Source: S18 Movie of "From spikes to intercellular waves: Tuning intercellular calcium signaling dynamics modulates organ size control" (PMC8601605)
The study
The authors combine a computational model with live imaging of larval wing imaginal discs, the tissue that forms the adult wing, to ask how upstream signals and gap junctions shape calcium activity across the tissue and how this relates to organ size.

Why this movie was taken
It is one of a set comparing genetic changes to upstream signalling with a control. nub-Gal4 drives the calcium sensor GCaMP6f (greyscale, brighter when cytosolic calcium rises) and extra wild-type Gαq, a G-protein subunit that activates phospholipase C, in the wing disc pouch. The disc, from a third-instar larva, was dissected and cultured ex vivo in Grace's low-ecdysone (20E) medium, with no fly extract listed. Single panel, spinning-disc confocal, 20x. The methods give one frame every 10 s for 1 h, matching 361 frames; the printed clock reads 00:00 min in both the first and last frames, so it should not be relied on. Scale bar 100 µm.

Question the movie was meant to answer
What calcium activity, if any, occurs in the pouch when Gαq is overexpressed, and how is it distributed in space and time?

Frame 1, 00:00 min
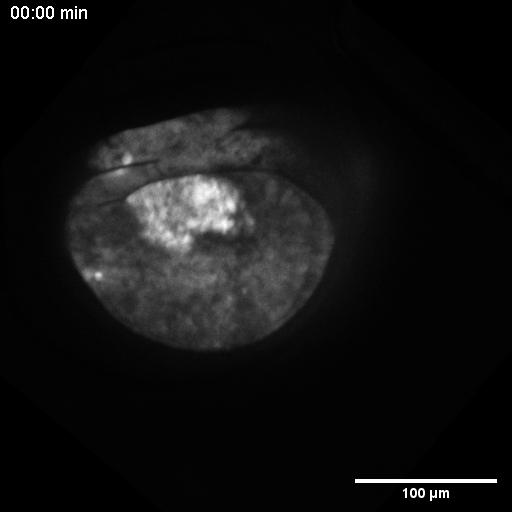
The wing pouch is a sheet of tightly packed epithelial cells that will form the wing blade, and here its cells carry both GCaMP6f and extra Gαq. Normally, ligand-bound receptors activate Gαq, which switches on phospholipase C. This makes IP3, which opens IP3 receptors on the ER and releases calcium into the cytosol, and SERCA pumps then refill the store. Gap junctions let IP3 and calcium pass between neighbours, so one cell's release can recruit others. The experiment asks what happens when the pouch has more Gαq to relay upstream signals: isolated spikes, local transients, travelling waves or sustained elevation.

Activity is already present and multicellular. A continuous domain of cells, roughly 90 by 50 µm, has high cytosolic calcium against the fold bordering the pouch, while most of the pouch, about 190 µm wide, stays near a dim, mottled baseline. Such a coherent group suggests gap-junction-coupled release, though its ragged edge and uneven brightness imply that cells differ in calcium level or sensor expression. Darker cells beside the domain could be recovering from an earlier rise, but this is a guess. Two or three small bright spots elsewhere may be single active or damaged cells. One frame cannot show whether the domain is spreading, fading or fixed.

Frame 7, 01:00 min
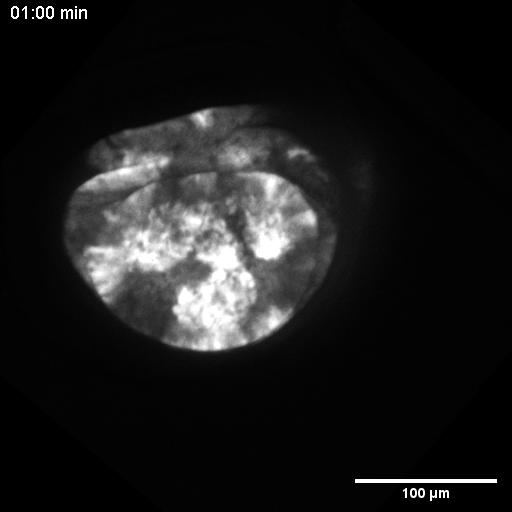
The pouch is generating intercellular calcium waves from several separate foci, so the activity is neither a fixed plateau nor isolated spikes. A spot about 10 µm wide appears in quiet mid-pouch tissue at 10 s and grows to nearly 60 µm by 60 s, its front moving roughly 0.5 µm/s. Other foci expand inward from the pouch margins, and patches light up across the fold. The original domain is itself a travelling wave: cells beside the fold dim as its front advances into the pouch, and by 60 s it meets the mid-pouch wave.

Extra Gαq probably raises IP3 enough for many cells to initiate release, with gap junctions recruiting neighbours. Cells behind the front would then recover through SERCA uptake and IP3-receptor inactivation. The dark strip that persists between two active domains fits refractory cells, supporting the earlier guess. The bright spots at the pouch margin and near the fold now look like wave-initiation sites, since activity spread from them, though damage as a trigger is not excluded.

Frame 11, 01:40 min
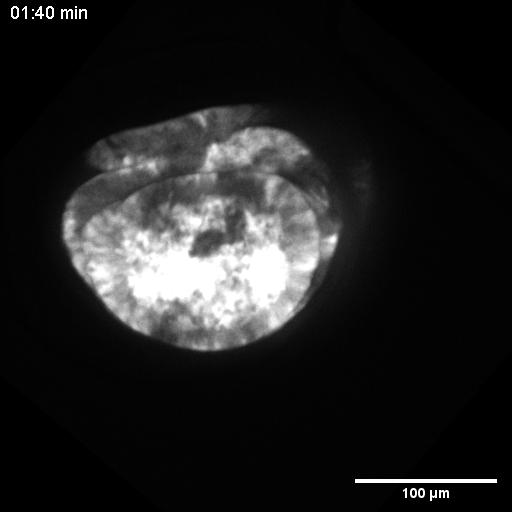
The separate waves have merged, and most of the pouch now has high cytosolic calcium at once. Fronts from the mid-pouch wave and the pouch margins converge on the quiet gaps on either side, filling both by 01:40 at roughly 0.5-1 µm/s, and a continuous high-calcium band now crosses the pouch. The signal is saturated there, so cell-to-cell differences in peak calcium are hidden.

Recovery runs alongside this recruitment. A patch about 25 µm long in the central pouch, active at 01:00, goes dark and stays so for about 20 s despite active neighbours, whereas the unfired tissue just below it lights up. That contrast supports a refractory state, probably from IP3-receptor inactivation or ER store depletion. The lower part of the dark strip I called refractory lit up by 01:10, so those cells were still excitable. Across the fold, another wave spreads with dimmer cells behind it, while the earlier bright strip fades.

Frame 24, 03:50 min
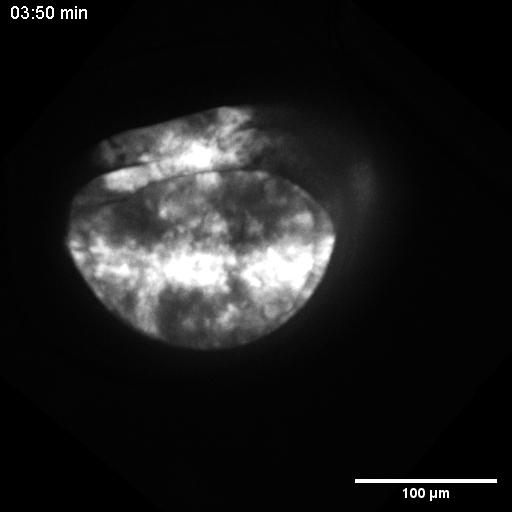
The pouch is moving from near-global activation to patchy recovery, and its cells now differ in how long calcium stays high. The dark central patch refills from its edges and is active again by 02:20. Its quiet period, roughly a minute, fits a short refractory phase that ends once IP3 receptors and ER stores recover.

From about 02:40 the tissue on both sides dims, leaving a broad high-calcium band along the pouch's long axis that persists to 03:50. Its cells may have more sustained IP3 production, slower clearance or higher transgene expression. It could follow the dorsal-ventral boundary, but no marker shows this, and saturation could hide repeated spikes.

Excitability remains outside the band: a patch near the fold lights up by 03:30, and the lower flank re-activates between 03:10 and 03:30, then fades. Across the fold, a wave crosses the tissue at about 1 µm/s or faster, with dimming behind it, though a shifting disc outline suggests that some dimming there reflects tissue movement or focus.

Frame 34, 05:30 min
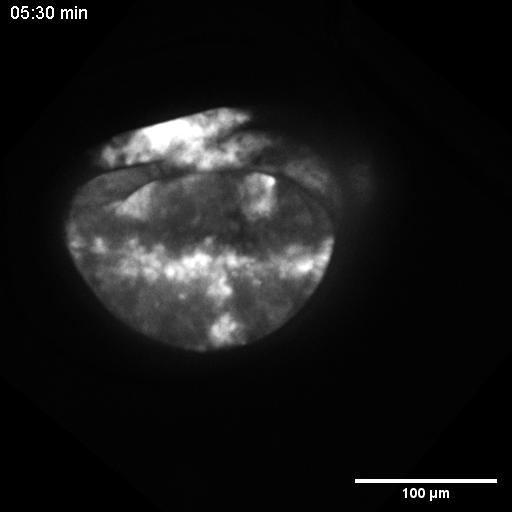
The pouch is recovering from near-global activation, while short, local waves continue. The long-axis band thins from roughly 35 to 20 µm as cells at its edges recover first, leaving a ragged, mostly unsaturated row by 05:30. Three minutes of elevation in its core suggests sustained IP3 production or slow clearance there, though higher sensor expression could exaggerate it.

The flanks regain a fairly even baseline but remain excitable. The patch between the band and the fold recovers first beside the fold: by 04:20 the cells there are almost at baseline while those farther in stay high up to the band, and by 04:50 most of the patch has faded. That order fits a wave moving inward from the fold with recovering cells behind it. Two patches then travel apart beside the fold between 05:00 and 05:30, at about 0.5-1 µm/s, each leaving dimmer cells behind. A third, about 20 µm wide, appears at the opposite pouch margin between 05:10 and 05:30. These waves probably stay small because recently fired neighbours are partly refractory or their IP3 is locally limited.

Across the fold, high calcium shifts toward the outer edge while the strip beside the fold dims, consistent with another passing wave.

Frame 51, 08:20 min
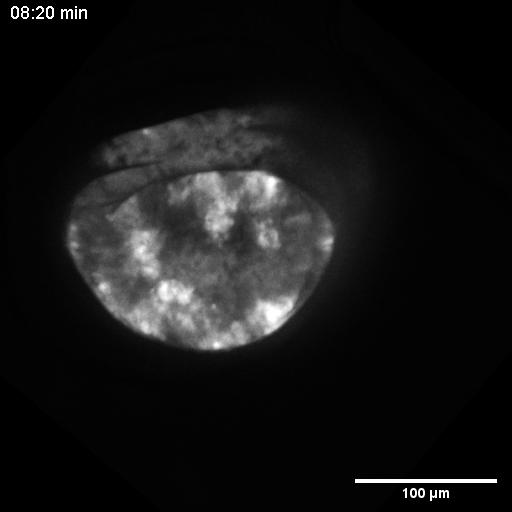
The pouch ends its long-axis elevation and returns to repeated local waves, now concentrated around its periphery. The band breaks into islands by 06:30 and is largely gone by 07:00. Its quiet core cells still glow about 1.2-1.6 times brighter than other quiet pouch cells, as they did in the opening frame before the band formed. A higher sensor level or resting calcium there therefore exaggerates the band, although it cannot by itself explain why these cells stayed raised for minutes. A patch toward one lateral side of the former band stays active to 08:20, through either sustained release or repeated firing.

Near the outer margin, a roughly 40 µm arc at 07:00 lengthens by 07:20 around dimmer cells, which are active again by 07:50. That fits recovery within about a minute. From the fold side, activity pushes about 25 µm inward between 07:50 and 08:20, near 0.8 µm/s. Much of the central pouch stays quiet, probably still refractory or store-depleted after its long elevation, or receiving less IP3.

Across the fold, cells return to an even baseline by 07:20, so activity there is also episodic.

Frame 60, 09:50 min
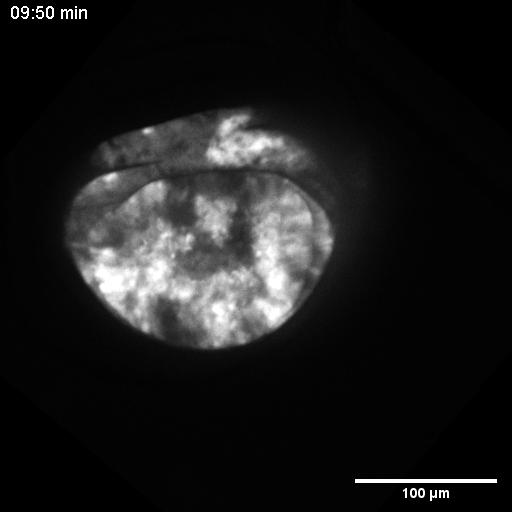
The pouch is entering a second round of widespread activation, this time recruited mainly from its periphery. Activity along the outer margin spreads inward and joins neighbouring patches. The flank that stayed quiet until about 09:00 then fires within roughly 40 s, leaving a broad horseshoe of high calcium by 09:50. This return supports a recoverable refractory state rather than lasting store depletion.

Recovery proceeds alongside it. The fold-side wave pushes into the central pouch by 08:50, then much of the tissue next to the fold falls dark by 09:40. A patch at the outer margin, active at 08:40, is also dark by then. One fold-side patch remains bright, either through sustained release or refiring. The innermost pouch is only partly recruited, perhaps because its cells are still refractory or make less IP3.

Across the fold, a separate focus appears at 08:50 and spreads to about 75 µm by 09:50. Its front slows from roughly 1 µm/s or more to nearly stationary, suggesting that IP3 or excitability limits its spread.

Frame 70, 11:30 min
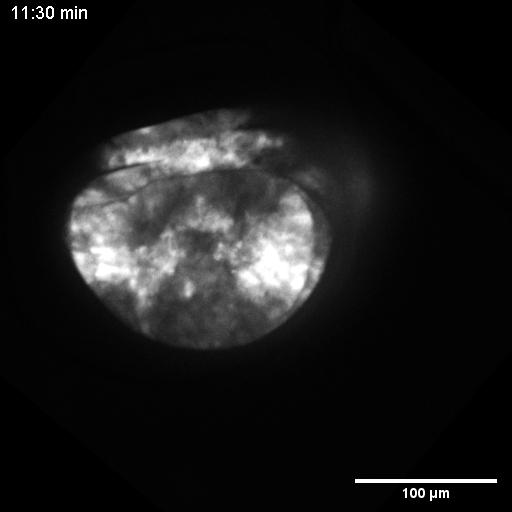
The second wave of activation spreads through nearly all the tissue between the core and the fold but engages only a minority of core cells, and then retreats into two lateral domains. Scattered cells of the innermost pouch fire by 10:10-10:20, more weakly than their neighbours. At most about a quarter of the core is clearly above baseline at once, and a central patch is dark again by 11:00. Some core cells were therefore excitable, while most were probably still partly refractory or low in IP3 after their long elevation. Recovery then widens from the already dark outer-margin patch, and that margin is almost entirely at baseline by 11:30, as expected if the cells that fired first recover first. High calcium persists at both ends of the long axis, echoing the earlier band and strengthening the case for regionally sustained IP3 production or slow clearance, although saturation could hide refiring.

Across the fold, the stalled wave restarts beside the fold, running along it at about 0.5-1.2 µm/s while its earlier outer part dims. The limit I inferred was therefore temporary. A separate focus between the folds brightens by 10:10, spreads, and is fading by 11:30.

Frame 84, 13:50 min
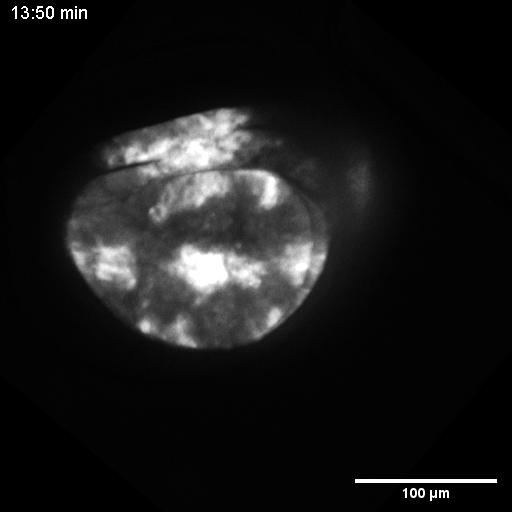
The pouch rebuilds its long-axis band and then starts a new round of local waves at its margins. The dark central patch fires again as activity moves in from one lateral domain, so a nearly continuous band links the centre to that end by 12:20, while the tissue toward the fold goes quiet. The central cells had recovered before joining, so re-excitation helps make this band and slow clearance alone cannot explain it. The band's return at the same place strengthens the case for locally higher IP3 production or excitability. By 13:50 it has split into a saturated core about 70 µm long and two shrinking end patches.

A patch beside the fold appears by 13:00 and dims by 13:30, while two foci light up nearby. One has grown inward at roughly 0.7 µm/s by 13:50, and the other side forms an arc. Outer-margin foci fire repeatedly from 12:20, probably as cells there leave refractoriness.

Across the fold, high calcium lasts throughout, suggesting sustained release or unresolved refiring.

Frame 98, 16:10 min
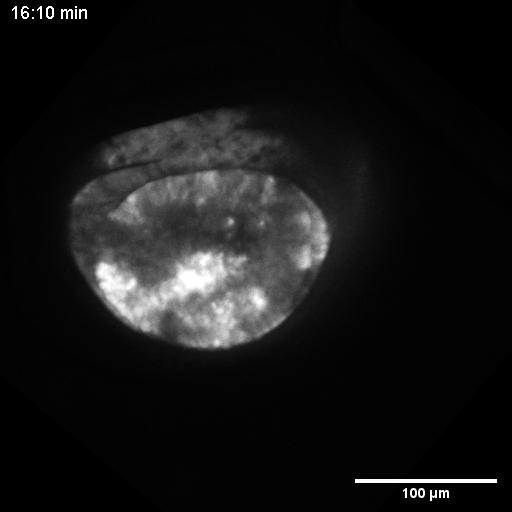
The pouch now runs different calcium regimes side by side: its flanks fluctuate and partly refire while the central core stays high. Waves from the outer margin spread inward and fill the tissue up to the core between 14:10 and 14:40. About a quarter of that flank then recovers from 14:50 and is recruited again by 15:50, while the rest stays raised. Beside the fold, the active domain is broad at 14:10, draws back at one end by 14:40 and extends again along the fold by 15:20-15:50, then dims; most cells in its middle never fully recover in between. Where cells do recover, refiring after about 70-100 s fits a refractory period of roughly a minute. The core remains saturated until about 15:20 and then shrinks, linked to one lateral domain by 16:10.

In the quiet strip between core and fold, a few spots about cell-sized brighten without recruiting neighbours, and one persists from 15:20. These may be single-cell releases in refractory or low-IP3 tissue, or dying cells.

Across the fold, cells return almost to baseline by 15:20, so their elevation was long but still episodic.

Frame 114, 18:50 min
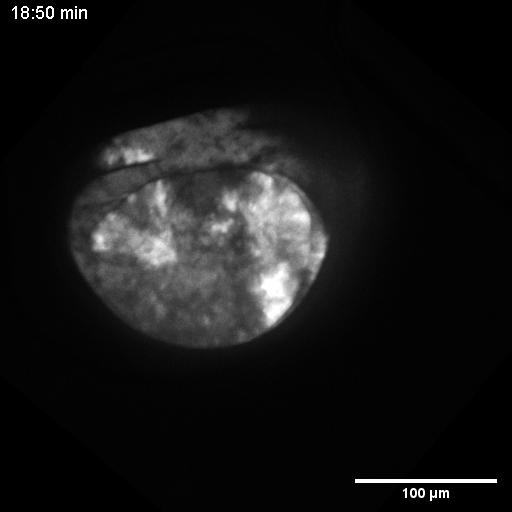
The pouch ends its second long-axis elevation and shifts activity into tissue that had been quiet. The core thins and fragments by 17:30 and is near baseline by 18:20, so elevation here again lasts minutes but ends, perhaps through IP3-receptor inactivation or partial store depletion.

The outer-flank wave travels along the margin at about 0.3 µm/s, with cells behind it recovering by 18:20. This is slower than earlier fronts, as if partly refractory tissue limits recruitment. Activity beside the fold also moves inward at one end, while a new domain fires toward the other; by 18:50 that domain joins the flank wave in a continuous region about 100 µm long.

In the quiet strip, one spot briefly becomes a roughly 10 µm cluster and shrinks back by 17:00. A chain of active cells then crosses it, and by 18:20 activity bridges the two sides. The strip was therefore only temporarily resistant to recruitment, which makes dying cells a less likely explanation for the spots.

Brief foci also fire between and across the folds by 16:40, with another across the fold by 18:50.

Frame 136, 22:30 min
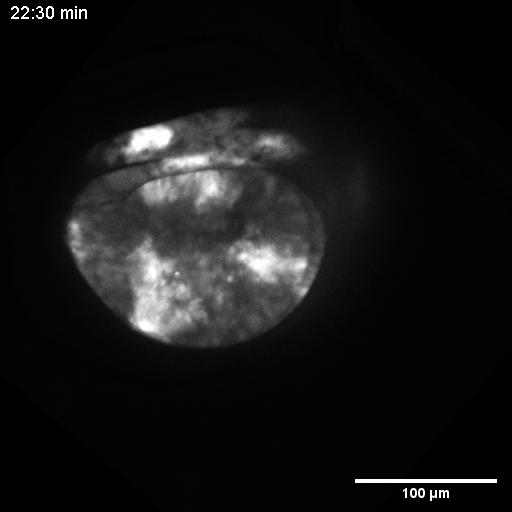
The pouch breaks its broad activation into several waves, which then move into rested tissue. By 20:00 the strip once resistant to recruitment fires as a nearly continuous chain linking the two lateral regions. It then contracts to a patch that drifts toward the fold at only about 0.3 µm/s with dimmer cells behind it, as expected if partly refractory neighbours slow recruitment.

One lateral domain stays saturated from 20:00 to 21:50 while the tissue on its fold side recovers. The long-axis end thus sustains release without an active central core, so prolonged elevation is not unique to the centre.

A small persistent patch on the other side suddenly expands after 21:50, reaching the outer margin by 22:30, at about 0.8 µm/s if one front. Those cells had been quiet for minutes and had probably regained full excitability.

As the drifting patch reaches the fold, cells just across it light up, and both sides have spread along it by 22:30. This suggests transmission through the folded epithelium, though a separate focus farther across the fold shows that cells there also initiate independently.

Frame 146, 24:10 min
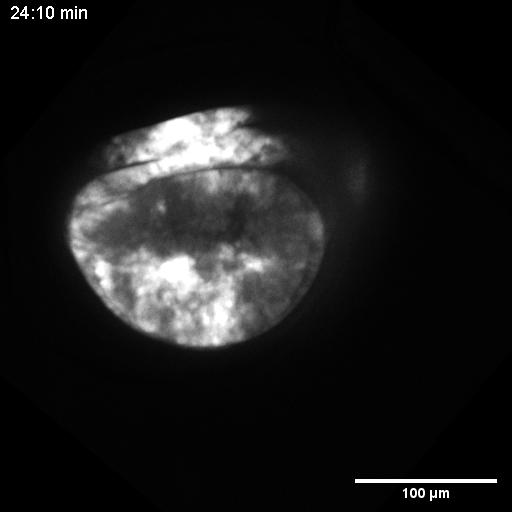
The pouch re-excites its outer flank within about a minute, while the tissue across the fold becomes active almost everywhere at once. The outer-flank wave advances at about 0.7 µm/s and by 23:00 forms an arch around recovered cells about 30 µm wide. Those cells fire again by 23:50, matching the short refractory period inferred earlier. The inner limb of the arch carries the core into its third elevation, with calcium high there by about 23:50.

Across the fold, activity runs along it at roughly 1 µm/s, reaches one end of the pouch by 23:20 and joins activity at the pouch margin there. Coupling around the end of the fold is therefore another possible route between the regions. Separate domains farther across the fold merge by 23:40.

The strip between core and fold stays mostly dark: a thin chain of cells enters it by 23:50 but has largely gone by 24:10. Much of it has been quiet for over 90 s, so a one-minute refractory period cannot explain this alone. Its cells probably make less IP3 or recover more slowly. The lateral domain opposite the newly active margin fades, ending its long elevation.

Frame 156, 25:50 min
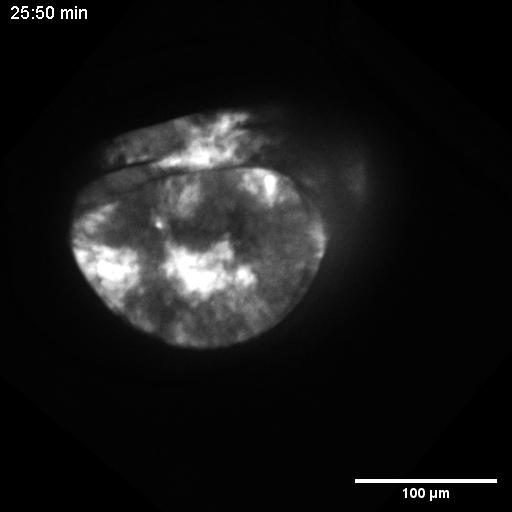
The pouch develops its third long-axis elevation as the outer flank recovers. Much of the flank dims by 25:20, while the core stands out as a saturated domain about 60 µm wide. A lateral domain stays high too, but cells between them go dark from 25:20. Recurrence in the same place strengthens the case for regionally higher IP3 production or slower clearance.

In the strip between core and fold, one narrow column fires at 24:30, fades by 25:00 and fires again at 25:20 around a bright spot. A faint streak nearer the fold, already lit at 25:10, joins the column by 25:30 and widens into a patch by 25:50 while cells behind it dim. The two were probably recruited separately before they joined, rather than by one very fast front. The spot may be a repeating initiator or a damaged cell. Refiring within about a minute means that slow recovery, which I proposed for the strip, does not apply to this column.

A new focus brightens beside the fold at 25:10. Across the fold, activity contracts from one end toward a still-active centre.

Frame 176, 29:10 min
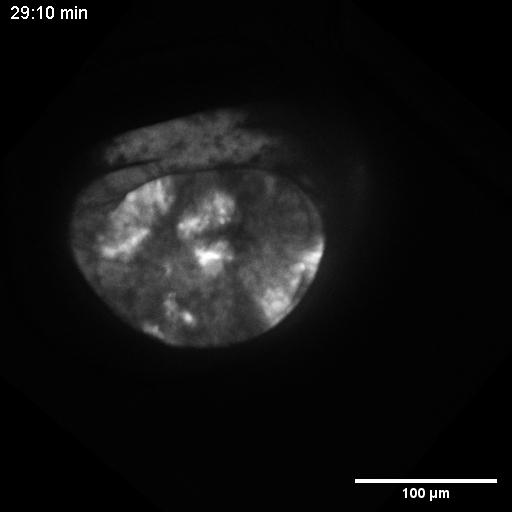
The pouch is replacing its third core elevation with several slower, smaller domains. The core shrinks from about 65 to 30 µm by 29:10, ending after minutes as before. At 26:20 its activity joins the column in the resistant strip and runs almost to the fold, then partly fades. From about 27:20 activity spreads in the strip again, and by 29:10 a domain about 40 µm wide fires there, separated from the core by a narrow dark gap. Lastingly low IP3 production there now looks less likely; cells in the gap may be refractory or poorly coupled.

In the outer flank, a narrow streak forms by 26:20 and barely moves until 28:00. It then widens toward the margin at about 0.6 µm/s, and by 29:10 its original cells have dimmed. The front was therefore held, probably by unrecovered neighbours, then released. The opposite lateral domain likewise shifts toward the fold as its outer part recovers, joining a focus that appears beside the fold by 27:30.

Small outer-flank foci recruit few neighbours until a patch appears at the margin by 29:10. Across the fold, cells return to an even, quiet baseline by 28:00.

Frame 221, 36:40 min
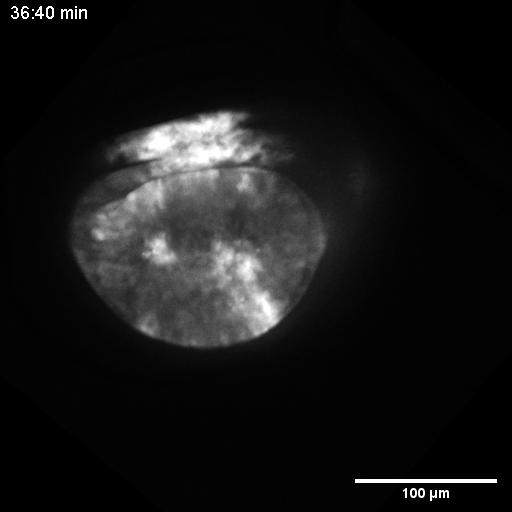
The pouch lets its third core elevation end and moves activity outward, leaving the core near baseline by 30:20 and mostly quiet until lateral activity reaches its edge from about 34:40. The resistant-strip domain drifts to the fold at only about 0.1-0.2 µm/s and fades by 33:00, probably limited by partly recovered neighbours.

One lateral domain, merged from separate patches, saturates by 31:40, then travels slowly along the long axis toward the core. Between 33:00 and 36:00 its outer edge retreats nearly 40 µm inward, about 0.2 µm/s, leaving cells at baseline behind it, while a patch about 20 µm wide fires ahead of it at the core's edge around 34:40-35:20. By 36:40 a less intense domain links core and outer flank. The steady shift of the domain fits lateral cells helping to re-excite the core, though saturation could hide refiring inside it. The outer flank fires as a ring around recovered cells at 34:10, then contracts.

Foci across the fold recruit few neighbours at 31:40. A wave starting between the folds, near one end of the pouch, by 33:00 then runs along them at roughly 0.4-0.8 µm/s, and nearly all the tissue across the fold is high by 36:40. Its start beside quiet pouch suggests local initiation. At 35:30 the pouch fires as a wedge with its base on the fold, which strengthens the case for transmission through the folds.

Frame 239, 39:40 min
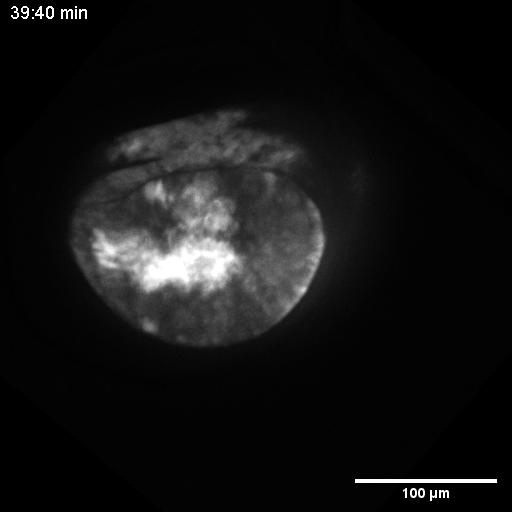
The pouch is building its long-axis elevation for a fourth time, about 15 min after the third began, compared with about 11 min between earlier onsets, as lateral activity joins the core. One lateral domain absorbs an isolated patch by 37:10 and pushes inward, while the domain linking core and outer flank loses its flank end. A gap up to 15 µm wide separates them for over a minute, then closes by 39:10; by 39:40 a saturated band about 100 µm long has formed. This strengthens the case for lateral re-excitation of the core, with the gap probably held by partly refractory cells.

Activity beside the fold enters the resistant strip twice: a weak column nearly reaches the core at 38:10 and largely fades, then a second advance meets the band by 39:40. The strip can thus refire within about 90 s, further evidence against lastingly low IP3 there.

Across the fold, cells stay saturated until about 38:10, then recover almost to baseline by 39:40, those nearest the fold last. Recovery there while the core rises suggests that IP3 supply and clearance are set regionally.

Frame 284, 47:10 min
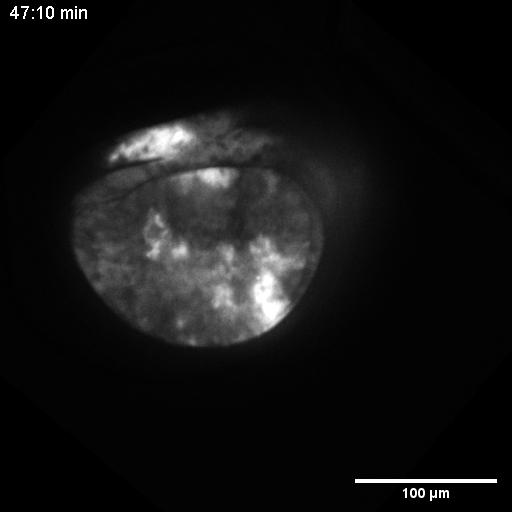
The pouch ends its fourth long-axis elevation and hands activity to its opposite lateral side and periphery, as after earlier rounds. The core is still saturated at 41:00, shrinks by 42:10 and is near baseline by 43:20. The adjoining lateral domain retreats to the margin. On the other side, separate foci merge into a large domain by 43:20, which then shifts inward and toward the outer flank as the cells it leaves dim, its trailing edge leaving the lateral margin at about 0.1 µm/s. Although active for minutes close to the core, it recruits only small patches at the core's edge by 47:10. Lateral activity alone is therefore insufficient; core cells probably also need to recover from IP3-receptor inactivation or store depletion.

The outer flank fires from about 42:40, spreads along the margin by 44:40, then fades. Activity beside the fold enters the resistant strip as a narrow column that fades by 46:30. A separate focus appears just beyond its tip at 46:40 and opens by 47:10 into a 20 by 35 µm ring around dimmer cells, probably a small wave recovering behind its front.

Across the fold, two small foci at 46:00 give way to a 60 µm domain by 47:10, supporting independent initiation there.

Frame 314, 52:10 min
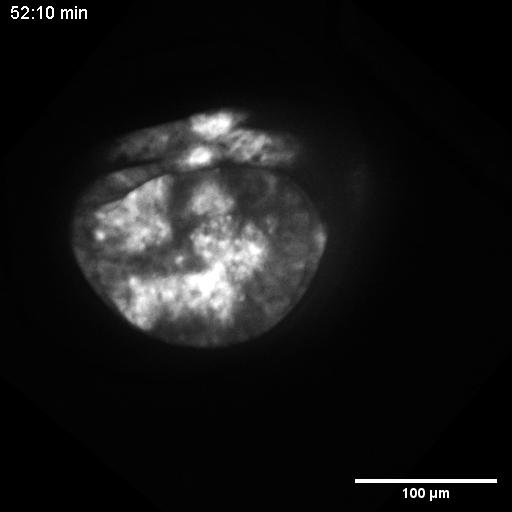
The pouch passes from a near-quiet state, with under a tenth of its area active around 49:30, into another broad activation, with core calcium rising about 13 min after its fourth elevation began. By 49:40 the long-active lateral domain has left the outer margin and contracted, and a wave beside the fold has shrunk. The lateral domain keeps creeping toward the core at just under 0.1 µm/s with dark cells behind it, and lies at the core's edge by 51:00. By 50:30 separate foci fire in the core, resistant strip and outer flank; by 52:10 these join the lateral domain in one connected region. Core cells quiet since about 43:20 now fire beside lateral activity that earlier barely recruited them, which supports regained excitability as a requirement. The lateral cells just active stay dark, probably refractory or store-depleted.

Across the fold, activity moves toward the fold by 48:50, enters the tissue between the folds by 49:40 and runs along it by 50:30. A pouch domain about 50 µm wide lies against the fold by 51:20, but it begins at 50:40 as a small focus roughly 30 µm inside the pouch and grows back to the fold. Despite the suggestive timing, that origin favours local initiation over transmission here. Separate foci farther across the fold show that initiation there continues too.

